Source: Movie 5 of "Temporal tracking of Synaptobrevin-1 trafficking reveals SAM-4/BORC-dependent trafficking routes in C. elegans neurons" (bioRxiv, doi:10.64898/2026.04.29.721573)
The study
The authors hold a newly made synaptic vesicle protein, SNB-1 (synaptobrevin), in the endoplasmic reticulum (ER) of worm touch receptor neurons, release it by feeding the worms biotin (the RUSH system), and follow where it goes and which proteins accompany it.

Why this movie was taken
It looks at released SNB-1 in the cell body of a PLM touch neuron alongside a second synaptic vesicle protein. Wild-type L4 larva, anaesthetised with tetramisole, about 20 min after biotin feeding. Green: SNB-1::SBP::eGFP, the released cargo. Magenta: SNG-1::mScarlet (synaptogyrin), a transmembrane synaptic vesicle protein that is not held by the hook. Where both are strong, the overlay looks whitish. Spinning-disk imaging, the two colours taken one after the other, 3.2 frames per second (about 0.3 s per frame), played at 10 per second. Single panel, a very small crop of 23 by 23 pixels (about 3 µm across if the stated 0.13 µm pixel is unchanged). Scale bar 1 µm according to the legend.

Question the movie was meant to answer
In the cell body at this time after release, how do the SNB-1 and SNG-1 signals relate to each other in position and movement?

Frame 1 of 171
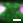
The cell body of this PLM touch neuron is sorting a synaptic vesicle protein partway along its route from the ER toward the axon. SNB-1 has one membrane anchor and was held in the ER through its SBP tag; biotin displaces that tag from the hook, so a cohort of SNB-1 can leave together. In worm neurons, such cargo normally passes through Golgi stacks scattered in the cell body, then leaves in carriers that kinesin-3 (UNC-104) hauls into the axon. SNG-1 spans the membrane four times and was never hooked, so it marks compartments already occupied at steady state. The experiment asks whether SNB-1 joins SNG-1 in these compartments, and whether the two then move together.

About 20 min after biotin, SNB-1 is divided between two pools. One compartment is strong in both proteins, with an SNB-1-rich fringe along one side; a second, about 2.5 µm away, carries SNG-1 with less SNB-1. Both are probably Golgi or post-Golgi membranes, though no Golgi marker is present. Between them lies weaker, mottled SNB-1 with little SNG-1, probably ER that has not emptied, plus out-of-focus signal. Overlap at this resolution shows proximity, not a shared membrane, and one frame cannot show movement.

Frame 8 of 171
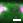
The SNB-1- and SNG-1-rich compartment is giving rise to a smaller SNB-1-rich domain, perhaps the first step in making a carrier. Over about 2 s its rounded margin facing the second compartment draws into a blunt tip. This shape fluctuates at first; then, in the last second, the tip resolves into a bright spot about 0.5 µm from the main mass, with a dimmer gap between them and a bridge still joining them along one edge. The spot's near-white signal indicates that SNG-1 is there too, though SNB-1 is relatively stronger than in the parent. Because the colours are taken in turn, motion could exaggerate that difference.

A bud or tubule pulled out by a motor would look like this, as would a separate vesicle that had been lying against the compartment and is now moving away. Separation is not complete, so fission cannot be claimed. The second compartment remains SNG-1-dominated and nearly stationary, which argues against drift of the whole cell.

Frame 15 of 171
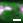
The compartment is extending a tubule-like carrier that holds both SNB-1 and SNG-1. Over about 2 s the bud's tip advances another 0.5 µm toward the second compartment, fluctuating little at first and then moving steadily. The bud becomes an elongated body nearly 1 µm long, while its connection to the parent thins to a dim, SNG-1-tinted neck. The parent and the second compartment stay put, so the extension is local.

Sustained movement in one direction favours a motor pulling on membrane over random jiggling, though no motor is labelled. At roughly 0.25 µm/s it is several times slower than typical UNC-104 transport in axons, as expected if the membrane is still tethered. A row of unresolved vesicles could look similar. The neck still carries signal, so scission is not shown.

The earlier "SNB-1-rich domain" needs softening: the balance swings from SNB-1-rich to SNG-1-rich to nearly even within successive frames, so the two proteins move out together, but their ratio is uncertain.

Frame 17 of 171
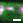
The carrier now appears to be breaking free of its parent compartment, taking both SNB-1 and SNG-1 with it. The neck is still visible about 0.3 s into the interval; by the end its SNG-1 tint has faded and the gap holds only signal close to the surrounding SNB-1 haze. The carrier's rear has also moved away from the parent, while its tip has gone forward roughly 0.25 µm in 0.6 s. Whole-body movement, rather than tip extension alone, is what scission followed by continued motor pulling would produce. A tether too thin or dim to detect could remain, so later frames must confirm the break.

SNB-1 now looks stronger at the front and SNG-1 at the rear. Movement between the two sequential exposures could create this offset, so it is not good evidence for separate domains. The parent keeps strong signal from both proteins, indicating that only part of its contents left.

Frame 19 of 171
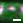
The carrier now looks separate from its parent and moves on as a whole, with SNB-1 and SNG-1 still in the same body. A faint SNG-1-containing tail reaches back toward the parent midway through the interval, then disappears, leaving only SNB-1 haze in a wider gap. My previous note therefore probably placed the break about 0.3 s too early, though a connection too thin to detect could still remain.

Over 0.6 s the rear advances about 0.25 µm and the tip about 0.2 µm, most of it in the first half, so the carrier becomes slightly shorter. Near-equal movement of both ends is what a motor pulling a freed body would produce. The small shortening could be trailing membrane recoiling once its tether gave way, or a tilt out of the focal plane, and is close to what can be resolved here.

SNB-1 remains slightly biased to the front and SNG-1 to the rear even as the tip slows, but one such frame cannot establish separate domains. The parent retains both proteins.

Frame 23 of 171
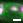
The carrier is now travelling as a separate body, with SNB-1 and SNG-1 moving together, which strengthens the case for scission. Its tip advances about 0.35 µm toward the second compartment in 1.25 s: roughly 0.1 µm in the first half, with a hesitation of only about 0.3 s, then 0.2 µm in the second. The rear follows by about 0.3 µm, leaving a wider gap with only SNB-1 haze and no persistent SNG-1 link to the parent. Nearly continuous movement in one direction fits a motor pulling the carrier along a track with brief slowing, though moves this short could also include diffusion.

The front stays relatively richer in SNB-1 and the rear in SNG-1, even as the carrier slows. At this speed, motion between exposures would account for less than 0.1 µm, so I earlier leaned too heavily on that explanation. Uneven protein distribution or two closely spaced vesicles are now plausible, as is some colour misregistration.

The carrier ends dimmer while its neighbours stay bright, probably because it is leaving focus. Its front is now close to the second compartment, but fusion is not shown.

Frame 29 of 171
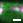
The carrier slows as it nears the second compartment and is behaving less like one compact vesicle. Its leading part moves forward only about 0.2-0.3 µm in 1.9 s, about half its earlier speed, and its SNG-1-rich rear follows by a similar distance. The two parts look distinct early on, nearly merge, then reappear about 0.4 µm apart. A flexible tubule meeting resistance in front could do this, as could two adjacent vesicles tumbling around each other; because the rear keeps up, nothing suggests that it is held in place.

SNB-1 is again stronger at the front, but that front often looks near-white, so it carries SNG-1 too: the proteins are unevenly shared, not sorted apart. Motion between exposures is now too small to explain the offset, and fixed colour misregistration would not make it come and go.

The carrier re-brightens before its rear fades, so the earlier dimming was not a steady exit from focus. Signals between its front and the stationary second compartment nearly touch, but each remains distinguishable; docking or fusion is not shown.

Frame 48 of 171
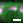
The carrier pushes up against the second compartment and then backs away, still carrying both SNB-1 and SNG-1, so it has not been absorbed by fusion. Over the first 3 s it shortens, and its rear follows the front until its signal merges with the compartment's edge. Over the next 3 s the carrier retreats about 0.4 µm in two short steps, reopening a clear gap, and ends stretched, with an SNG-1-rich tail pointing toward the parent.

Reversal could come from opposing motors, such as kinesin and dynein, from a brief tether letting go, or from confined diffusion. Brief contact with some protein exchange cannot be excluded, but the second compartment stays put and SNG-1-rich, with no lasting gain in SNB-1.

During the retreat SNB-1 remains on the side facing the second compartment and SNG-1 on the side facing the parent, the same order as during the advance. A delay between the two exposures would have reversed that order with the direction of travel, so it is not the main cause. An unevenly loaded carrier, or two vesicles travelling together, fits better, although part of the offset could be misregistration.

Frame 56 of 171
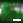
The carrier backs off for about 0.6 s more, by roughly 0.15 µm, then reverses again and makes a second approach to the second compartment, with SNB-1 and SNG-1 still travelling together. At its farthest point the two signals merge into one compact, near-white body. The body then covers about 0.4 µm in 1.9 s, most of it in a quick step of about 0.3 µm within 0.6 s. By the end it is broader and dimmer, and SNG-1 signal fills much of the gap ahead.

The quick step, at about 0.4-0.5 µm/s, suggests a motor engaging briefly. Repeated approach and retreat over such short distances would also fit confined diffusion, and neither looks like a committed run toward the axon. The bridging signal could mean contact, but the last approach looked similar and reversed, so fusion is not supported.

The SNB-1-rich front and SNG-1-rich rear reappear after merging, then SNB-1 briefly dominates before the mix evens out. This keeps both an unevenly loaded carrier and two closely associated vesicles possible; noise and changing focus probably contribute to the rapid swings in ratio.

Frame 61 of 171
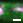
The carrier has now reached the second compartment, taking both SNB-1 and SNG-1 with it. The SNG-1-bridged gap becomes a short arc within about 0.3 s, then an unbroken band that persists for the remaining 1.2 s. The carrier's near-white centre moves about 0.3 µm closer, its trailing signal shrinks, and it ends compact against the compartment's edge.

Tethering or docking would produce this, as would a motor or diffusion pressing the carrier against a membrane it cannot enter. Fusion should spread SNB-1 into the target and dissolve the carrier, yet a bright mixed body still sits beside an SNG-1-dominated compartment. A narrow fusion pore or brief exchange cannot be excluded, because membranes closer than about 0.25 µm blur together.

The SNB-1-rich side, first visible along one flank, blends into the body, so the two proteins look less segregated. The parent meanwhile looks more SNG-1-rich and bulges slightly inward, perhaps by remodelling, though a focus change could contribute.

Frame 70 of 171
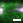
The carrier loses its separate outline at the second compartment, and SNB-1 and SNG-1 end in one shared bright mass. Entry is not smooth. Within about 1 s the mixed signal narrows to a wedge against the SNG-1-rich compartment. It then reappears as a near-white spot along one flank and stretches back toward the parent. Only in the last second does it draw in by roughly 0.4 µm, leaving a dim, tapering tail.

The compartment's visible edge is now brighter and paler, so SNB-1 has increased there relative to SNG-1. Fusion delivering both proteins would do this, making it more plausible than in my earlier notes, but a carrier lying over the compartment or slipping past it would look the same. The compartment is cut off by the edge of the field, so a carrier leaving on its far side would go unseen. SNB-1 that persists there without a reappearing carrier would favour fusion.

The parent is again near-white, so its SNG-1-rich look in my last note was probably fluctuation. Its inward bulge remains, so a lasting shift in the parent's position or shape is likely.

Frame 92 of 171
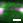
The carrier's SNB-1 stays with the second compartment for about 7 s, along with SNG-1, and no separate carrier reappears in view. This meets the test I set in my last note and makes fusion somewhat more likely, but it does not prove it. The bright mixed mass is not steady: it dims about halfway through, with SNB-1 concentrated along one flank, then recovers. A carrier docked on the compartment and rocking against it, partly beyond the edge of the field, would do the same.

The tail toward the parent has not finished drawing in, as my last note might suggest. It persists at up to about 0.5 µm, varying in length. It could be unabsorbed carrier membrane or a tubule belonging to the compartment. It often looks richer in SNG-1 than the mass it joins, but colour is recorded more coarsely than brightness here and spreads from the bright mass, so the tail's composition cannot be judged. The gap beyond it holds mainly SNB-1 haze, with only faint, variable SNG-1, so a continuous link to the parent is not shown.

The parent stays in place and keeps both proteins.

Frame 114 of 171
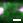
The second compartment loses most of its tail toward the parent, as if the last of the carrier's membrane were being drawn in, but not smoothly. Over the first 3.5 s the tail thins, regains SNG-1, then reaches about 0.3 µm farther toward the parent. It then shortens in about a second as the mass becomes compact and near-white. In the final 2 s the tail fades to a faint stub, and the mass ends as a blunt wedge.

Late absorption into a fused compartment would look like this, as would a tubule belonging to the compartment that extends and retracts, or a docked carrier swinging out of focus or beyond the field edge. Both proteins remain in the mass and no separate carrier emerges, so fusion stays plausible but unproven. The SNG-1-rich look of the tail was not stable: it turns pale twice, so it probably carries both proteins.

The parent stays in place with both proteins, and only SNB-1-dominated haze remains between the compartments.

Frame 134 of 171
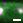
The second compartment sends a small carrier, dominated by SNG-1, back to the parent. Its tail lengthens again within 0.3 s, and a spot pulls off and crosses the gap, reaching the parent's margin about 2 s into the interval and then vanishing into its outline. It covers about 1.6 µm in 1.6 s, averaging 1 µm/s with one step near 2 µm/s. This is about four times the speed of the earlier, larger carrier and in the range of microtubule motors. Diffusion would be unlikely to carry a vesicle so far in one direction. Its SNG-1 is roughly a third as bright as in that carrier, and SNB-1 is weak, detectable mainly midway. The two proteins therefore need not travel in the same proportions. Whether it fuses with the parent is not shown.

A compact body holding both proteins then resolves at the second compartment, which weakens the case for fusion in my recent notes. The mass rounds up, SNB-1 rises relative to SNG-1 about 4 s in, and it turns near-white. By the end of the 6 s, a spot slightly richer in SNB-1 sits about 0.3 µm inside the field edge, while the SNG-1-rich signal beyond it has faded.

The original carrier, docked but never absorbed, could be reappearing. A fused compartment could instead be forming a new bud, or the whole compartment could be shifting inward. Bleaching alone is unlikely, because the parent keeps strong SNG-1. The spot has not moved clearly away, so release is not shown.

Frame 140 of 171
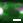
The membranes at the second compartment separate into an SNB-1-rich spot and an SNG-1-rich neighbour, further weakening the case for complete fusion. The mixed body first blurs and dims, then sharpens within 0.3 s into a spot that stays relatively rich in SNB-1 for over 1 s. It shifts about 0.2 µm sideways and slightly outward rather than back toward the parent. A faint arm containing SNG-1 lies beside it and becomes strongly SNG-1-rich only at the end, its brightest part about 0.4 µm from the spot.

A docked carrier rolling along the compartment's side would expose two such membranes. A fused compartment sorting SNB-1 into a bud could also do so, as could a new vesicle arriving from beyond the field edge. The parent shows no matching offset, so fixed colour misregistration is unlikely, but the strong SNG-1 arm rests on one frame. The spot still holds some SNG-1 and touches the arm, so neither complete sorting nor release is shown.

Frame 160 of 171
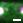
The second compartment keeps two distinct membranes side by side for about 5 s, an SNB-1-rich spot and an SNG-1-rich neighbour. The SNG-1 arm therefore no longer rests on one frame: it stays pale for the first 2 s or so, then strengthens. Lasting separation suits a docked carrier beside its target, though subdomains of one fused compartment would look similar. In the last second the arm shortens, the pair shifts slightly outward and the spot turns near-white, so SNG-1 is present there too and release is not shown.

Near the parent, a much dimmer spot appears within 0.3 s, about 1.5 s into the interval and roughly 0.5 µm from the parent's margin. It persists for nearly 5 s while drifting about 0.2 µm back, and ends as a pale, curved body nearly touching the parent. It is too small for its SNB-1 and SNG-1 shares to be told apart. Its sudden appearance means that it either came into focus or arrived quickly. The SNG-1-dominated carrier that ran to the parent about 8 s earlier makes a returning vesicle plausible, but a retracting bud or cargo-rich ER would also fit. Its drift is toward the parent, so a second departing carrier is not supported.

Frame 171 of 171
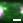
Both compartments now hold SNB-1 and SNG-1 unevenly, without visibly releasing a new carrier. In the second compartment, the SNB-1-rich spot and SNG-1 arm stay side by side for the full 3.4 s. The spot briefly spreads toward the parent and then draws back, while the arm turns paler in the last second or so. A docked carrier or subdomains of one fused compartment would both fit, so fusion remains undecided.

The parent develops an SNG-1-rich flank, with SNB-1 favoured on the opposite side. The two compartments' offsets point in opposite directions, so a fixed colour shift cannot explain both. Beside the parent's SNB-1-favoured flank, the small spot sharpens and shifts up to 0.2 µm closer, looking clearly SNB-1-rich only at the very end, with SNB-1 haze bridging the gap. It could be a returning vesicle, an attached bud or cargo-rich ER.

Overall, SNB-1 and SNG-1 leave the parent together and move together in the one bright carrier, while the fainter, faster carrier that returned was mostly SNG-1. The two proteins thus share some carriers but not in a fixed ratio, and whether they share one membrane even in the bright carrier remains unresolved.

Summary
This touch neuron's cell body sends SNB-1, freed from the ER by biotin, onward in company with resident SNG-1. At the start, two compartments, probably Golgi or post-Golgi, hold both proteins: the parent is strong in both, the second SNG-1-dominated. PLM cell bodies are known to have one to three Golgi puncta [PMC5716593]. Mottled SNB-1, probably in ER not yet emptied, lies between them. From about 1 to 4.5 s the parent extends a tubule-like carrier toward the second compartment. Its neck disappears by about 5.5 s, as expected for scission, though a very thin tether could remain. Carrying both proteins, the carrier advances at about 0.3 µm/s, slows near its target, retreats (about 12–15 s) and approaches again, reaching the second compartment by 19 s and losing its separate outline by 22 s. SNB-1 stays there. At about 36–37.5 s a fainter, SNG-1-dominated carrier leaves that compartment's tail and runs back to the parent at about 1 µm/s. From about 41 s an SNB-1-rich spot and an SNG-1-bearing neighbour resolve, so docking and fusion both remain possible. The parent keeps both proteins to the end, at 53 s. Motors probably drive much of the movement, but none is labelled.

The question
SNB-1 and SNG-1 overlap in the parent compartment, leave it in the same mobile carrier, and stay together through its advance, slowing and reversal. Frames 8–19 show departure, 23–56 shared movement, and 61–70 arrival. The overlap is incomplete: SNB-1 also fills a diffuse haze with little SNG-1, the proteins are often offset within the carrier (frames 19, 48) and at both compartments at the end (frame 171), and the second carrier (frames 115–120) is mostly SNG-1 with weak SNB-1. The movie clearly shows joint movement of one carrier but only partly answers the question. Sequential, diffraction-limited imaging, stored here with coarse colour, cannot tell one shared membrane from two adjacent vesicles, and two events cannot show how common each kind is.

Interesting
1. The carrier often has an SNB-1-rich front and an SNG-1-rich rear (frames 17–25), and keeps that order while retreating (frames 46–50), when a delay between exposures would have reversed it. This could mean lateral sorting within one membrane or two linked vesicles. Confidence is moderate for the offset, low for its cause. Simultaneous two-colour imaging with bead registration, swapped fluorophores and super-resolution would test it.

2. A small, fast carrier dominated by SNG-1 returns from the second compartment to the parent (frames 115–120). It could be recycling between compartments or part of the mixed population of synaptic vesicle protein carriers known in these neurons [PMC11081264]. Confidence is high for the movement, moderate for its low SNB-1, low for its role. Tracking many such carriers in *unc-104* and dynein mutants, with Golgi and endosome markers, would test it.

3. The large carrier backs away and returns (frames 40–61), and after arrival distinct SNB-1-rich and SNG-1-rich membranes resolve (frames 134–171), suggesting prolonged docking, or sorting after fusion. Confidence is high for the reversal, moderate for the separation, low for the mechanism. A wider, faster volume recording, with photoconversion of the parent's SNB-1 and repeated bleaching of the second compartment, would show whether carrier contents mix.

